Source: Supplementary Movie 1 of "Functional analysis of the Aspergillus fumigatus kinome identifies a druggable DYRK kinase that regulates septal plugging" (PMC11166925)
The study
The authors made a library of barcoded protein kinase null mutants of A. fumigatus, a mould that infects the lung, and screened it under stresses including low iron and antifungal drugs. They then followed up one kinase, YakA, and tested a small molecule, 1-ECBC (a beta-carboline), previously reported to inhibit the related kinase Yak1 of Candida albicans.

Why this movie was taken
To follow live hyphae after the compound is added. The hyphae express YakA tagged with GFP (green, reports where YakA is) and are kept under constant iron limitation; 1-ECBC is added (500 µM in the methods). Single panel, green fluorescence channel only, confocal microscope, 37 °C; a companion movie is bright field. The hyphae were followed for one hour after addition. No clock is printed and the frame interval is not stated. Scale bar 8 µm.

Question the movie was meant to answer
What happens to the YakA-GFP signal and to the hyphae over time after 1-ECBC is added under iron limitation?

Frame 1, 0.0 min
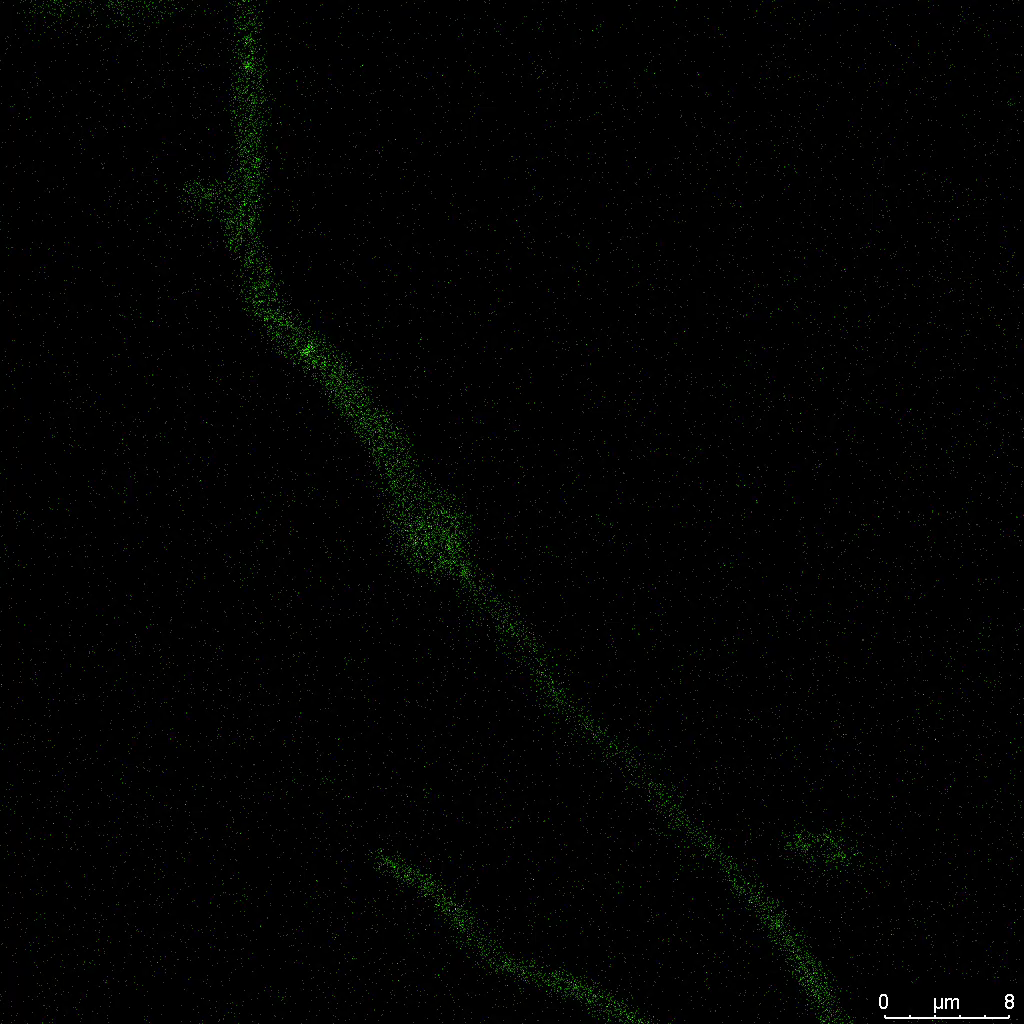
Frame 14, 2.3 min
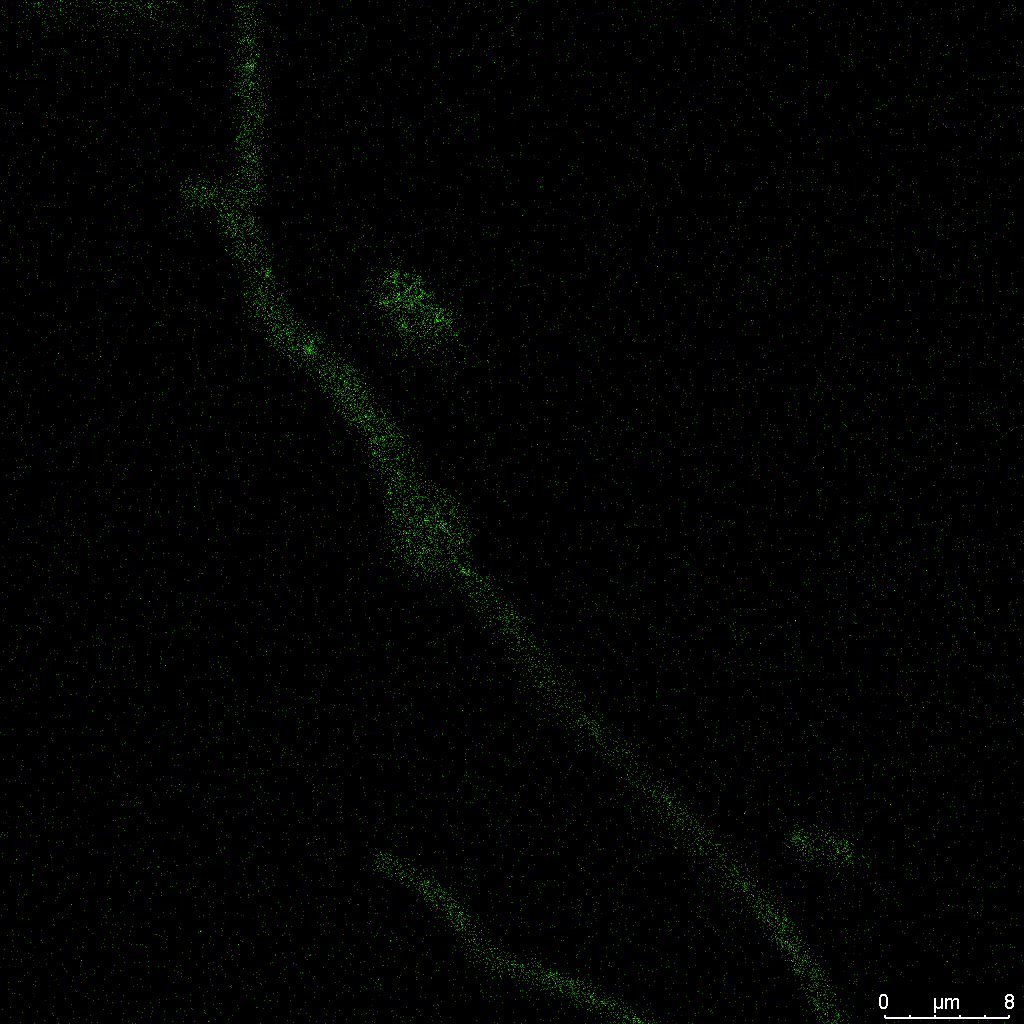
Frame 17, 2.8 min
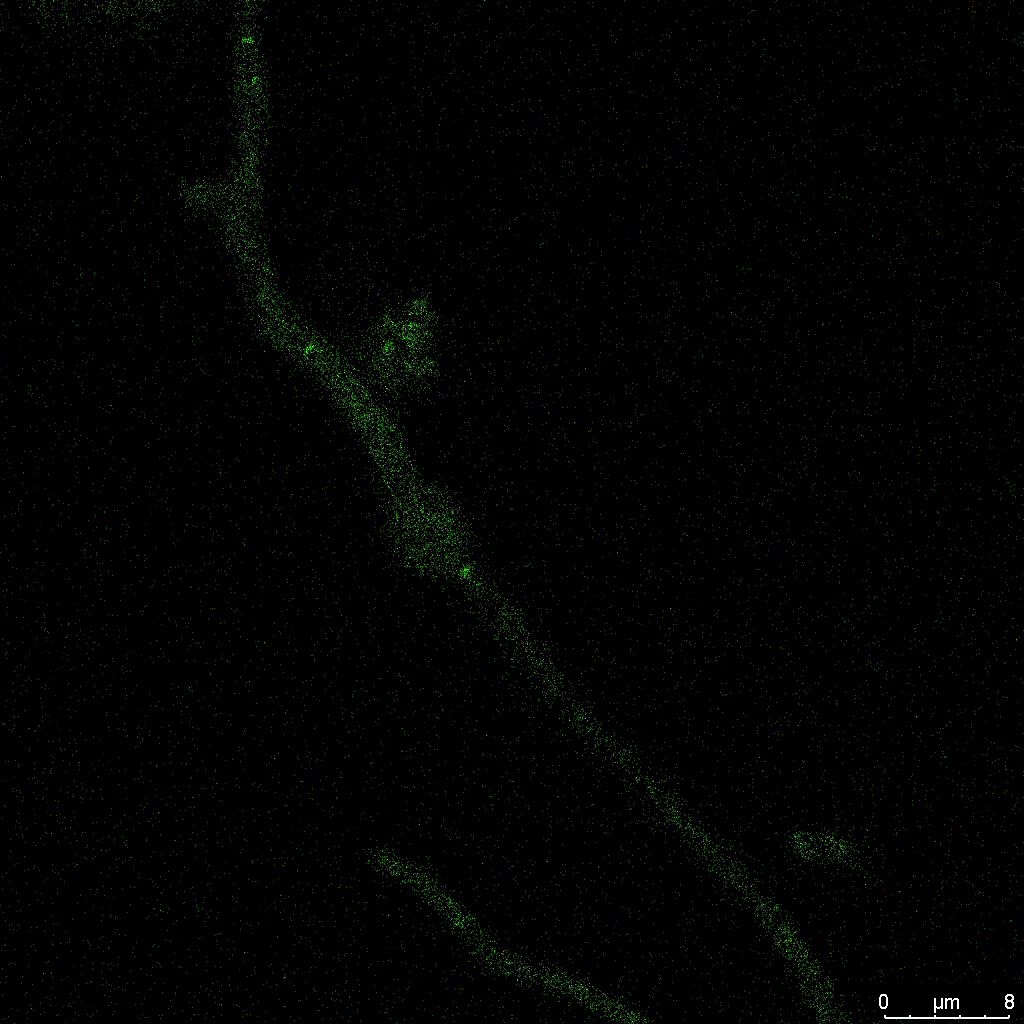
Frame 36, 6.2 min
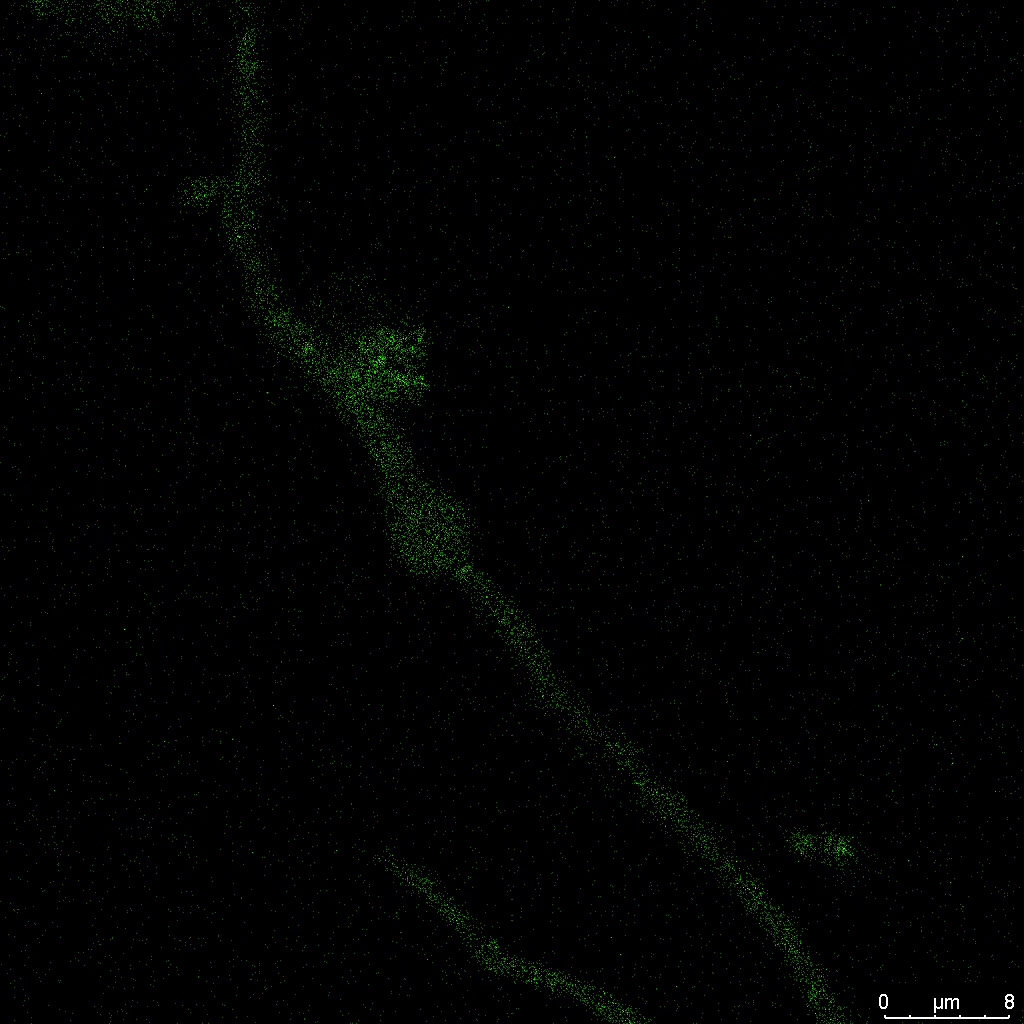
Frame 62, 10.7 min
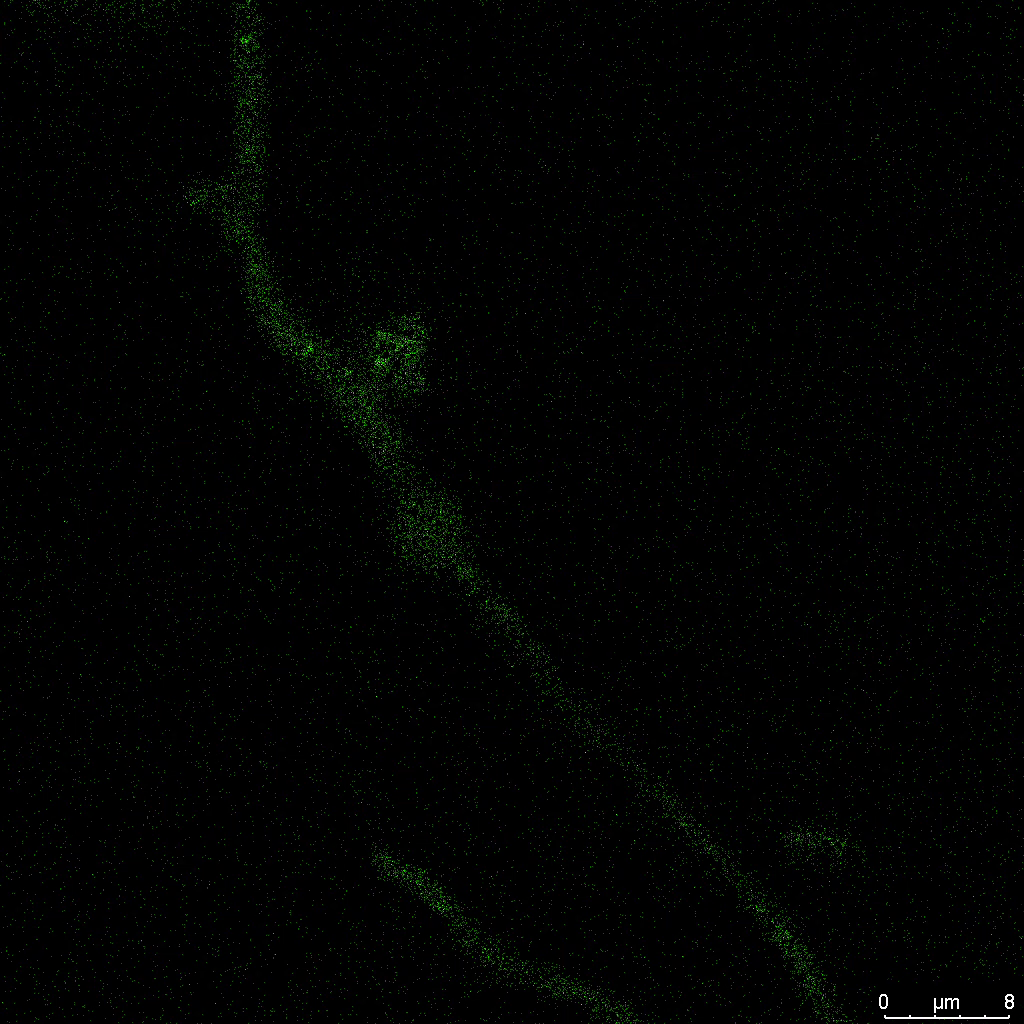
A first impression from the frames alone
YakA stays at probable septal pores through an hour of 1-ECBC, with no lasting gain or loss. Seen: three foci are present in the first minutes, recur at the same places and are still there at 60 min. Branch-side and neck foci end about as strong as they began, over a persistent cytoplasmic pool. Notes place the upper focus on a clear bright-field cross-wall and the other two on fainter bands. Known: 1-ECBC was reported to inhibit the related Yak1 of Candida albicans. Inference: if the drug enters the hypha and binds YakA, anchoring once made may not need continuing kinase activity or a free ATP pocket, so recruitment and retention could be separate steps. The authors' legend also says localized YakA is not removed, so the new part is the mechanistic reading. Target engagement is not shown.

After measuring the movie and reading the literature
YakA stays at septa after 1-ECBC is added
In one iron-starved hypha, three bright spots of the fungal kinase YakA stayed put for an hour after an inhibitor was added, which the authors already report, and the movie cannot show whether the inhibitor acted on the kinase there.

First, what cannot be tested. There is no vehicle movie, no readout of YakA activity, no kinase-dead YakA and no photobleaching, and the only other movie is the same hypha in bright field. Whether the drug inhibited the YakA seen here is unknown.

Septa in Aspergillus hyphae have a central pore that can be plugged, and the paper places the kinase YakA there under iron limitation. The question is what happens to YakA already at the pore when 1-ECBC, an inhibitor of the related Candida kinase, is added.

The observation holds for three of three foci in one hypha. Each is brighter than every matched cytoplasmic control in 38 of 38 time blocks; the upper focus falls within the highest control value of the movie in two blocks. The upper focus lies on a clear cross-wall, the neck focus on a fainter line, and the branch-side site is partly hidden by a clump, so 'septal pore' is firm for one and probable for two. Fitted above local cytoplasm, the foci end at 1.14, 1.08 and 1.28 times their start, with all slope intervals including zero. An artificial loss of half is detected at all three, of 30% at one, of 20% at none. Against this, one disc measure puts the neck about 30% lower at the end; another shows no change. Cytoplasm dims by 9-23%, so retention is not overall brightening. Some dips are shared between two foci and probably reflect focus.

Mechanism is untested. Fluorescent clumps drift in, which the authors call precipitate, so the dissolved dose is uncertain. In the paper's stills, one hypha per condition, the compound given with iron withdrawal is followed by no focus while an untreated hypha gains one. This suggests the drug acts in cells, not that it acts on YakA; the authors concede off-target effects. Slow turnover, trapping in a persistent Lah-HexA plug, incomplete inhibition and catalysis-independent anchoring would all look alike here.

The finding is in the paper. Figure 7B uses this movie and its legend says the drug prevents localisation but does not remove YakA in place; the text discusses why, as did the preprint. The first reader's mechanism is an untested extension. The nearest DYRK precedent, Pom1 in fission yeast, spreads within three minutes of inhibition, and separable recruitment and retention is known for LahC. What is left as new is a set of traces and a detection limit for one hypha.

To decide: photobleaching with and without drug, analogue-sensitive or kinase-dead YakA, a substrate readout and a vehicle control.

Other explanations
1) Too little active drug at the pore YakA: 500 uM nominal, but fluorescent clumps, called precipitate by the authors, are in view and the free dose is unknown. Against: recruitment blocked in a separate hypha with the drug. About 25%. 2) Steady state with exchange: ongoing iron stress replaces what leaves; requires incomplete inhibition or slow turnover; no FRAP. About 20%. 3) Plugged pore physically holds YakA with Lah and HexA, whatever its activity: compatible with persistent LahC/HexA and with Spa10-dependent stable LahC; a version of the favoured reading. 4) Spots are drug fluorescence, not GFP: clumps do shine in the green channel, but foci are present in the first block before the nearby clump settles, and drug-free hyphae show similar foci. Under 5%. 5) Focus drift hides a real loss: it adds dips, but a loss of half would still be seen at 3 of 3 foci; a loss of about 20% could not be separated from zero by the injection test. Large hidden loss under 10%. Probabilities overlap and are judgements.

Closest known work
Nearest: PMC11166925 (opened), same result and movie; left as new are only the measured traces, two further foci and a detection limit. PMC10312919 (opened, passages; preprint): same result, 'unblocking of the septal pore is a YakA independent process'. PMC4547846 (opened, passages): fission-yeast DYRK Pom1 detaches on autophosphorylation, and analogue-sensitive Pom1 spreads over the cortex within 3 min of inhibition; same question whether DYRK activity sets location, but there the kinase redistributes and here foci do not. PMC5345055 (opened, passages): A. fumigatus LahC is recruited without Spa10 but needs it for stable septal localisation, so recruitment and retention are already separable for a pore protein; no kinase or drug. PMC10023807 (opened, passages): A. oryzae pore proteins accumulate under cold stress; cites NIMA at the pore (Shen 2014, not available). PMC8536679 (opened, passages): 1-ECBC inhibits purified C. albicans Yak1. PMC6478894 (listing only, not opened): CK2 at Magnaporthe septal pores.

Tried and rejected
Decline of foci (none by fit; one neck measure against). Lasting gain: point estimates rise 8-28%, bootstrap intervals include zero. My own first statement that a loss above ~20% is unlikely was too strong: the injection test separates 50% at 3 of 3 foci but 20% at none. Splices or repeats (none). Noise peaks as false foci (rejected). Bright-field sharpness as a focus index: anti-correlated with focus brightness, not used. Growth arrest: lower tip and side branch show no evident extension, but there is no untreated movie, focus shifts, and Supplementary Fig. 8A already reports shorter hyphae. A second spot near the upper focus is transient, not counted.

